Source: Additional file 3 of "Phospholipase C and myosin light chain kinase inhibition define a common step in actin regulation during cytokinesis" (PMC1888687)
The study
The authors film living crane-fly and Drosophila spermatocytes as they divide, add chemical inhibitors during cytokinesis, and compare how the drugs affect division. One aim is to find out whether the effects of U73122, widely used to inhibit phospholipase C (PLC), really come from blocking PLC.

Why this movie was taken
It is the U73122 treatment of a crane-fly (Nephrotoma suturalis) spermatocyte, to be compared with an untreated cell and with cells given other drugs. The cell is held in a fibrin clot in a perfusion chamber at about 25°C and filmed in phase contrast with a 100× objective; there is no fluorescent marker and only one panel. The printed clock is time of day (h:min:s), from about 14:49:29 to 14:58:34. U73122 (4.3 µM) is added at 14:51:00, while the cell is dividing, and the cell is followed for only a short time afterwards. No scale bar is evident in the frames.

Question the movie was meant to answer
What happens to the cell's shape and to its cleavage furrow before and after U73122 is added, and when?

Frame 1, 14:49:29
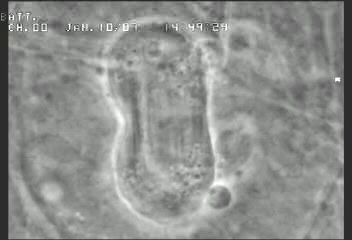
The cell is a crane-fly spermatocyte in early cytokinesis, already stretched along its spindle axis and starting to furrow at its equator. Normally, signals from the anaphase spindle activate RhoA at the equatorial cortex, where actin and myosin II assemble a contractile ring. Myosin light chain kinase and Rho kinase can phosphorylate myosin's regulatory light chain and so keep the ring pulling. PLC cleaves PIP2 into IP3, which releases Ca2+ that can activate the kinase through calmodulin, and diacylglycerol; PIP2 itself also helps hold the cortex to the membrane. In earlier work on these cells, continued PLC activity and Ca2+ appeared to be needed for furrowing, largely on the evidence of U73122, whose specificity is now in question.

At this point, about 90 s before the drug, the furrow is shallow and lopsided: one flank is clearly indented while the opposite one is only slightly drawn in, so ingression probably began unevenly. Long phase-dark strands, probably mitochondria lying alongside the spindle, still run unpinched through the equator, and granules crowd toward both rounded poles. The poles have smooth outlines; a small sphere touches one end, but whether it is a bleb or a separate body is unclear. This is the baseline for judging whether the furrow advances, stalls or relaxes.

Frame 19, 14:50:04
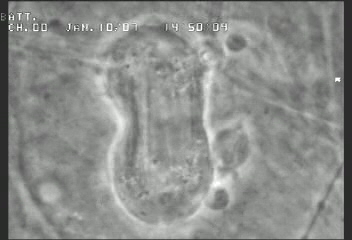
The contractile ring is still working, and the furrow advances steadily, with U73122 still nearly a minute away. The opposite flank, almost straight at first, now curves in at the level of the first notch and supplies most of the movement; the first notch sharpens but hardly deepens. The waist loses only about 6% of its width in half a minute. The ring is therefore probably pulling around more of the equator, though still unevenly. The two daughter halves keep much the same width, so there is no clear sign yet of cytoplasm swelling them as the equator tightens.

The long strands beside the notched flank follow its inward bend but remain continuous, so the ingressing cortex is probably pushing the mitochondria aside without yet pinching them. A focus shift near the end limits what can be read from the altered granules and the exact depth of the furrow, but the second flank was already moving in before it. This slow ingression is the pre-drug behaviour to compare with what follows.

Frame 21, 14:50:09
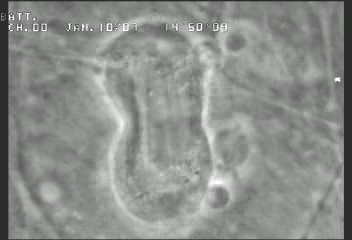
The cell does not visibly enter a new phase in these five seconds. The contractile ring holds its indentation and may tighten a little: the opposite flank dips in slightly more clearly at the level of the main notch, while the notch itself keeps almost the same depth. The focus was moved and returned during this interval, so such a small gain cannot be separated from a different optical section, and the altered granules near the poles cannot be read as transport.

The furrow does not relax, though, which suggests that myosin-driven tension at the equator is being maintained. The probable mitochondrial strands still pass the notch unbroken, bent along the inward-curving cortex, so the midzone remains wide open. U73122 is still about 50 s away, so this belongs to the untreated baseline: a partial, lopsided furrow whose progress is too slow to measure reliably over a few seconds.

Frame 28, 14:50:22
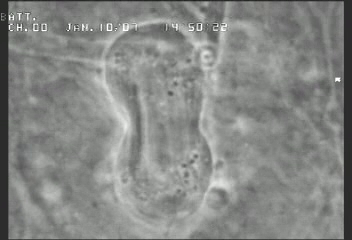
The contractile ring now draws in the second flank more clearly, so constriction is becoming more two-sided, although the first notch is still deeper. A focus change at the start accounts for part of the narrower waist. After the focus settles, however, the formerly straighter flank goes on curving inward over about ten seconds while the first notch barely moves. This small gain suggests that equatorial actomyosin is now also pulling effectively on that side, and it supports the earlier hint of tightening there.

The strands along the notched flank, probably mitochondria, remain continuous through the equator, so the ring has not yet begun to pinch the midzone. Phase-dark granules, made visible by the refocus, lie toward both poles and largely outside the midzone, probably because the spindle and its mitochondrial sheath exclude them. The poles stay smooth. With U73122 still 38 s away, this furrow is advancing without the drug, so a later stall or reversal would stand out.

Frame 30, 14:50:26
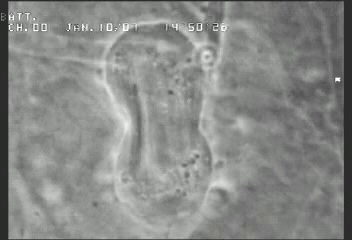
The contractile ring holds its two-sided constriction over these four seconds, with no measurable ingression or relaxation. The focus is moved away and back, yet afterwards the waist is essentially as wide as before and the first notch keeps its depth. The second flank now looks more angular than smoothly curved at the furrow. That could mean tension is concentrating in a narrower equatorial band, but a slightly different optical section would give the same look.

While the focus is displaced, the second flank still bends inward at the same level, so its indentation probably extends through some of the cell's depth, as expected of a ring. The probable mitochondrial strands still cross the equator unbroken. Several granules near one pole fade while their neighbours stay put, which fits the focus change better than transport. With U73122 still 34 s away, the untreated furrow remains stable and partly ingressed.

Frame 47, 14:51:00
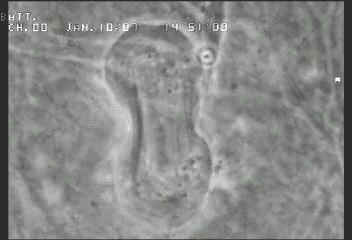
The contractile ring keeps ingressing up to the moment U73122 is added, and most of the gain is now on the second flank. Over about half a minute that flank is drawn steadily inward, and its angular notch sharpens while the focus is nearly steady. This supports the earlier suggestion that tension is concentrating in a narrow equatorial band, rather than the angle being only an optical effect. The first notch moves little; its extra depth and softer edge in the last second coincide with a refocus and cannot be counted as ingression.

The probable mitochondrial strands still run unbroken through the narrowing waist, so the midzone is being squeezed but not yet divided, and the poles remain smooth and rounded. The cell thus meets the drug with an active, two-sided furrow. Nothing here can be credited to U73122, which has had no time to act; what counts is whether this slow inward movement now continues, stalls or reverses.

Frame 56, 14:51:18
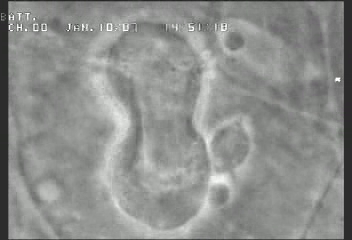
The contractile ring stays engaged through the first 18 s of U73122, with no clear stall, relaxation or measurable ingression. Focus is lost as the drug goes in and again near the end, but whenever the cell is sharp both flanks meet at the same equatorial notches and the waist keeps about its previous width. The first flank's crisper angle is therefore better explained by a new optical section than by a burst of contraction. The retained furrow means that myosin tension has not collapsed. The drug may still be entering, and any PLC block would need time to deplete IP3 and Ca2+ and lower kinase activity.

The probable mitochondrial strands remain continuous through the midzone, and both poles are still smooth. The oval body beside the second flank and the sphere below it stand out again when focus returns at 14:51:08. Both were already there at 14:49:29, at similar size and in the same places, and had only faded while the focus lay elsewhere. They are therefore not drug-induced blebs, and are probably neighbouring cells or debris held in the clot.

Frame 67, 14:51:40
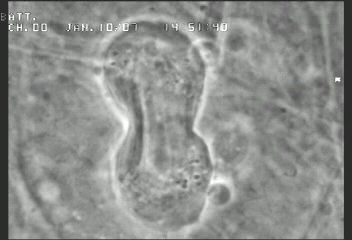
The contractile ring is still tightening 40 s after U73122 was added, at about its pre-drug pace. Once focus returns, at about 14:51:22, both notches lie where they were. The second flank then edges inward steadily and its angle sharpens, while the first notch barely moves, and the waist loses about 4% of its width in 20 s. The focal plane drifts a little over the same time, so the exact amount is uncertain, but the smooth inward movement is hard to explain by focus alone. There is no sign of relaxation, so enough myosin stays active to shorten the ring. Any PLC block is either incomplete, not yet felt by the ring, or not limiting.

The probable mitochondrial strands still cross the midzone, bent but uncut, and both poles keep their smooth outlines. The larger rounded body beside the second flank fades as the focus shifts while the adjoining cortex stays sharp, again as expected of separate material rather than a bleb. The smaller sphere below it persists without growing.

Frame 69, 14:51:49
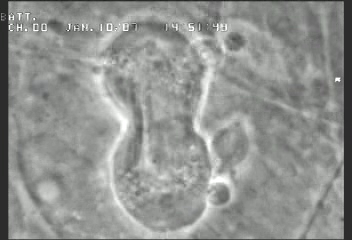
The contractile ring shows no further measurable ingression in these four seconds, 44 s after U73122 was added (the clock reads 14:51:44), and it has not let go either. Focus was lost and returned to a different plane, with thicker, softer cell edges, but both notches stay at the same equatorial level and the second flank lies within a pixel or so of where it was. This plane is close to the one seen just after the drug went in, at 14:51:10 to 14:51:14, and the waist is about 5% narrower than then. The tightening since drug addition is therefore real, not an effect of focus. The ring still has enough active myosin to pull the equator in.

The probable mitochondrial strands still pass the first notch unbroken, and the poles remain smooth, with no sign that the membrane is detaching from the cortex. The rounded body beside the second flank reappears in place with its own outline while the flank stays intact, as separate material would.

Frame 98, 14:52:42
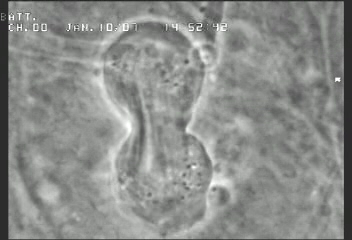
The contractile ring is clearly still ingressing 1 min 42 s after U73122 was added, at about the pace it had before the drug. Part of the narrower waist comes from a refocus before 14:51:59, which shifts the first flank's edge. The second notch, however, moves inward smoothly throughout and sharpens, by an amount equal to about an eighth of the waist's width since 14:51:44, while the first moves much less. Myosin must still be active enough to shorten the ring, not merely hold it; any PLC block is incomplete, too recent, or not yet limiting.

The probable mitochondrial strands bend more closely around the first notch but remain continuous, so the midzone is compressed, not cut. The pole nearer the small sphere reaches further out and looks less evenly rounded from about 14:52:12. That could be an early cortical change, but its edge is also going out of focus, so it is not yet evidence of a drug effect. No bleb is seen growing.

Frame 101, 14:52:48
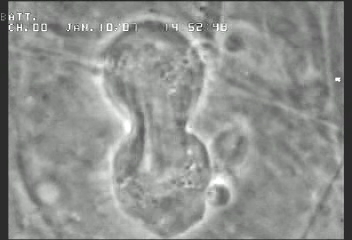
The contractile ring keeps its grip 1 min 48 s after U73122 was added, with no measurable ingression or relaxation in these six seconds. Focus is lost and returns to a different plane, yet both notches are at the same equatorial level and the waist is essentially unchanged, so the ring is still under tension. The probable mitochondrial strands still pass through the midzone uncut; their altered contrast follows the focus.

The more informative change is at the pole nearer the small sphere. Its edge is now better defined and still tapers to a blunt point between fairly straight sides, so the uneven outline first suspected at 14:52:12 is probably a real change in cell shape, not just blur. Uneven cortical tension or a pull from the fibrin clot could cause this; timing alone does not tie it to PLC or to the drug. The rounded body beside the second flank reappears with the new plane, separate from an intact cortex, so it is again not a bleb.

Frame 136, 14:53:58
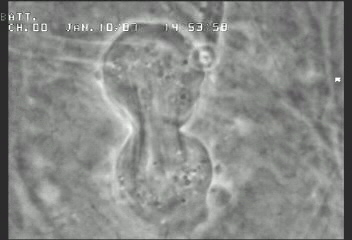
The contractile ring is still ingressing almost 3 min after U73122 was added, but it is now slowing. Refocusing before 14:53:00 produced some of the apparent narrowing, but with the equator sharp afterwards the waist loses roughly another tenth of its width over the next minute. The second notch does most of the moving, while the first advances only slightly, so the ring keeps its lopsided pattern. The second notch's inward speed, steady until now, falls by about a quarter at first and to about half by the end, with no refocus to explain it. Enough myosin is active to keep shortening the ring, but the ring is either pulling less or meeting more resistance. A delayed loss of PLC signalling would fit; so would an off-target effect, or the packed midzone pushing back.

The probable mitochondrial strands remain continuous at the first notch, and a dark strand near the second now bends around that corner, so the closing cortex is probably compressing the spindle sheath from both sides without cutting it.

The tapered pole blurs again, so its shape change cannot be followed. The small ring-shaped body at the opposite pole sharpened with the refocus and then did not grow, so it is not evidence of blebbing.

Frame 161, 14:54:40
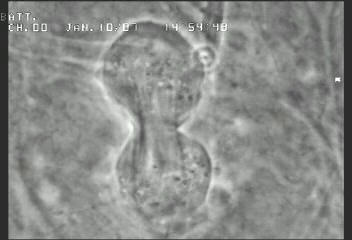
The contractile ring has almost stopped shortening 3 min 48 s after U73122 was added (the clock reads 14:54:48). Over 50 s the waist narrows by only about 4%, almost entirely because the second notch edges inward, while the first stays put. The second notch now moves at about a fifth of the speed it had during the first two minutes of the drug, and it is practically still in the last 20 s. The gain itself is close to the focus error, but the slowing is not, because it continues the loss of pace seen in the previous minute. With no widening, active myosin is still at least sustaining equatorial tension. Delayed loss of PLC signalling, an off-target effect, or resistance from the compressed midzone could each slow the ring.

Fine lengthwise strands show more clearly between the equator and the granules of one daughter half; like the dark strands at both notches, they are continuous, so the midzone is squeezed but uncut. The granule cluster keeps its position, while single granules appear and fade with focus, which is weak evidence for transport. The tapered pole remains too blurred to follow, and no bleb grows from either daughter half.

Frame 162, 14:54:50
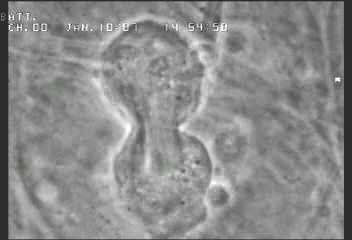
The contractile ring neither tightens nor lets go measurably in these two seconds, nearly 4 min after U73122 was added. Both notches stay sharp at the same equatorial level, so actomyosin is still holding tension there. The whole cell is now seen in a different focal plane, which moves the first flank's edge outward and makes the waist look a little wider; the second notch stays where it was, so this is not evidence of relaxation. The very small gain of the previous minute is no larger than this focus effect, which leaves the ring essentially stalled. The dark strand at the first notch, probably mitochondria, still runs uncut through the midzone.

The tapered pole is visible again and keeps its fairly straight, angled sides, which supports a lasting change in cell shape, from uneven cortical tension or the clot's grip. The opposite daughter half looks less smooth beside the ring-shaped body; that could be cortical unevenness or simply the new section. The rounded body near the tapered pole sharpens without growing, so it is not a new bleb.

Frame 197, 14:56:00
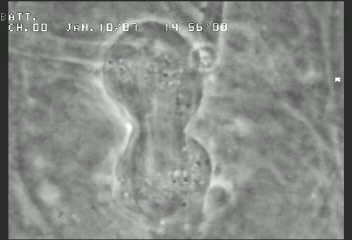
The contractile ring first stalls and then gives way, the first convincing sign of furrow regression. For about 30 s both notches hold and the waist stays constant. From roughly 14:55:24, almost 4½ min after U73122 was added, the second notch slips outward at a steady pace, about as fast as it had earlier moved in, and by 14:56:00 the waist is a tenth or more wider. Its tip blunts and the adjoining daughter flank straightens, while the first notch stays sharp and in place. The focus hardly changes during the retreat, so it cannot account for this movement.

The side that had ingressed most is thus losing its hold, probably because active myosin or its cortical anchorage is failing and cytoplasmic pressure is pushing the equator out. Delayed PLC inhibition, with less Ca2+-driven kinase activity, would fit; so would an off-target effect. Regression alone does not identify the fault: in other work, crane-fly furrows also stopped and regressed when calyculin A blocked myosin dephosphorylation (PMC1847834). The probable mitochondrial strands remain uncut. The ring-shaped body looks rounder, but focus could explain that; bleb growth is unproven.

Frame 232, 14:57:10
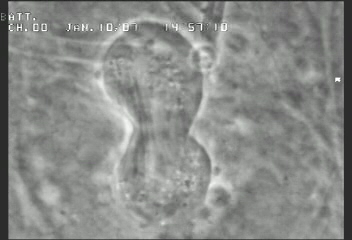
The furrow goes on regressing 5 to 6 min after U73122 was added, though more slowly. The second notch slips outward at its earlier pace until about 14:56:28, blunting as it goes, then continues at about half that speed, its tip sharpening again from about 14:56:46. The first notch stays in place, so the waist ends about a tenth wider. Some equatorial actomyosin is therefore probably still bearing tension. The ring is probably unequally weakened: the second side yields while the first holds, shifting the neck sideways.

This makes sudden, complete loss of myosin activity unlikely; gradual weakening fits better. Reduced Ca2+-driven kinase activity could do this, but so could an off-target effect, and the shape cannot separate them.

Two rows of dark patches come into view across the midzone, one on each side of the equator, with a paler stripe between them running from notch to notch. The stripe may be the furrow's band of cortex where it crosses the upper or lower face of the cell, but without a marker this is a guess. The probable mitochondrial strands stand out more sharply along the first flank and run unbroken between the daughter halves, so the midzone is still open. The ring-shaped body blurs without growing, so there is again no clear blebbing.

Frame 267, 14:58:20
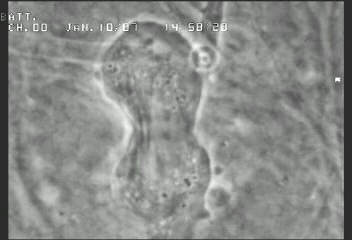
The furrow keeps regressing on the second side, more than 6 min after U73122 was added, continuing the slow retreat of the previous minute. The second notch slips outward mainly between about 14:57:22 and 14:57:49, and the waist ends roughly a tenth wider. The notch then stays open and blunt, and the flank leading toward the ring-shaped body straightens. Focus shifts during the fastest part, turning granules from bright to dark, so the apparent jump is probably exaggerated; the notch was already moving out before the shift, and holds its place for about half a minute after it.

The first notch barely moves, so equatorial actomyosin probably still bears some tension there. The contractile ring is probably weakening gradually and unevenly rather than collapsing. Lower Ca2+-driven kinase activity, weakened cortical anchorage or an off-target effect could each explain this.

The probable mitochondrial strands remain continuous through the midzone, with clearer gaps between them at the first notch that appear as the focus shifts. The two dark rows flanking the equator persist. The ring-shaped body looks larger and crisper, but as the focus changed, bleb growth is unproven.

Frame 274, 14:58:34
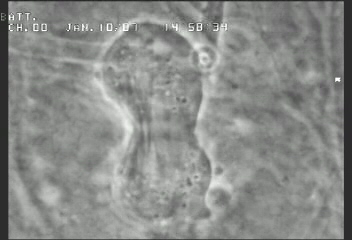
The weakened contractile ring holds its partial grip through the last 14 s, with no recovery and no certain further regression about 7½ min after U73122 was added. The second notch stays open and blunt, and any outward slip is no larger than the effect of the slow focus drift. The first notch keeps its place, so some equatorial actomyosin probably still bears tension there. The probable mitochondrial strands still run uncut through a wide midzone, so the daughters remain broadly joined.

The ring-shaped body looks smaller and softer as granules near it also change contrast, so its larger look at 14:58:20 was probably optical, not bleb growth.

Over the movie, the furrow kept ingressing at its pre-drug pace for about 2 min after the drug, slowed over the next 2 min to a stall, and from about 14:55:24 regressed on its second side, fast at first and then more slowly. That delay fits gradual loss of myosin activation or cortical anchorage, but cannot show whether PLC inhibition or an off-target effect caused it, nor whether the furrow would later have regressed completely.

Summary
A crane-fly spermatocyte divides by tightening an equatorial actin–myosin II ring, whose pull depends on myosin activation and on anchorage to the membrane. At 14:49:29 the furrow was shallow and lopsided. By 14:50:26 the second flank was also indenting, and ingression was under way when U73122 was added at 14:51:00.

The ring kept working under the drug. For nearly 2 min the second notch moved inward at about its pre-drug speed, and by 14:52:42 both notches were sharp. It then slowed, and by about 14:54 the waist had narrowed to little more than half its starting width. From about 14:54:26 it was practically still; the small changes around 14:54:48–14:54:50 fall within focus error. From about 14:55:24 the second notch slipped outward and blunted, at first about as fast as it had come in, then more slowly after 14:56:28. A further slip at 14:57:22–14:57:49 coincides partly with a refocus. By 14:58:34 the waist was roughly two fifths wider than at its narrowest, about three quarters of its starting width, while the first notch had barely moved.

Strands that are probably mitochondria stayed continuous across the open midzone. The ring therefore probably weakened gradually and unevenly, without losing all tension.

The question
The movie answers the shape question fairly clearly, but the cause only partly. Before the drug, the cell changes from a stretched body with one main indentation to a two-sided furrow (14:49:29, 14:50:26). Afterwards, ingression continues unslowed for nearly 2 min (14:52:42), slows to a stall over the next 2 min (14:54:50), then partly regresses from about 14:55:24, nearly 4½ min after addition (14:58:34). The study's untreated crane-fly cell closes its furrow past half-width without such a plateau or reversal, so stall and regression are not the normal course. No convincing blebbing appears; the rounded bodies beside the second flank were there before the drug.

Repeated refocusing makes the exact rates uncertain, but the widening is too large and too steady for focus alone. One cell cannot link regression to PLC or even prove the drug caused it. Nor does regression show that myosin lost its phosphorylation, since calyculin A, which blocks its removal, also makes these furrows regress (PMC1847834). The movie ends before the furrow's fate is known.

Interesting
1. The second notch made most of the ingression and nearly all the regression, while the first stayed in place. The untreated cell in this study is also lopsided, so the asymmetry need not come from the drug. The ring may be unevenly activated or anchored, or the clot or mitochondrial bundle may brace the first side. The asymmetry is clear, its cause a guess. Imaging labelled myosin and actin around the ring, in cells with different clot contacts, would test this.

2. The cell lengthens during ingression, as one pole reaches outward and tapers, and may shorten during regression (14:54:50 against 14:58:34). Cytoplasm may flow poleward and back as ring tension changes. My confidence is low to moderate, and lower for the shortening, because that pole is blurred. Focus stacks with volume measurement and tracked granules would test it.

3. During regression a pale stripe flanked by two rows of dark patches appears across the midzone, and the compact dark strand at the first notch (14:54:50) appears as several thinner strands by 14:58:34. The stripe may be the furrow's cortex seen face-on; the strands may spread as squeezing eases, or microtubules holding them may loosen. My confidence is low, since the strands separate as the focus shifts. Myosin, mitochondrial and tubulin labels, with drug washout, could separate these.

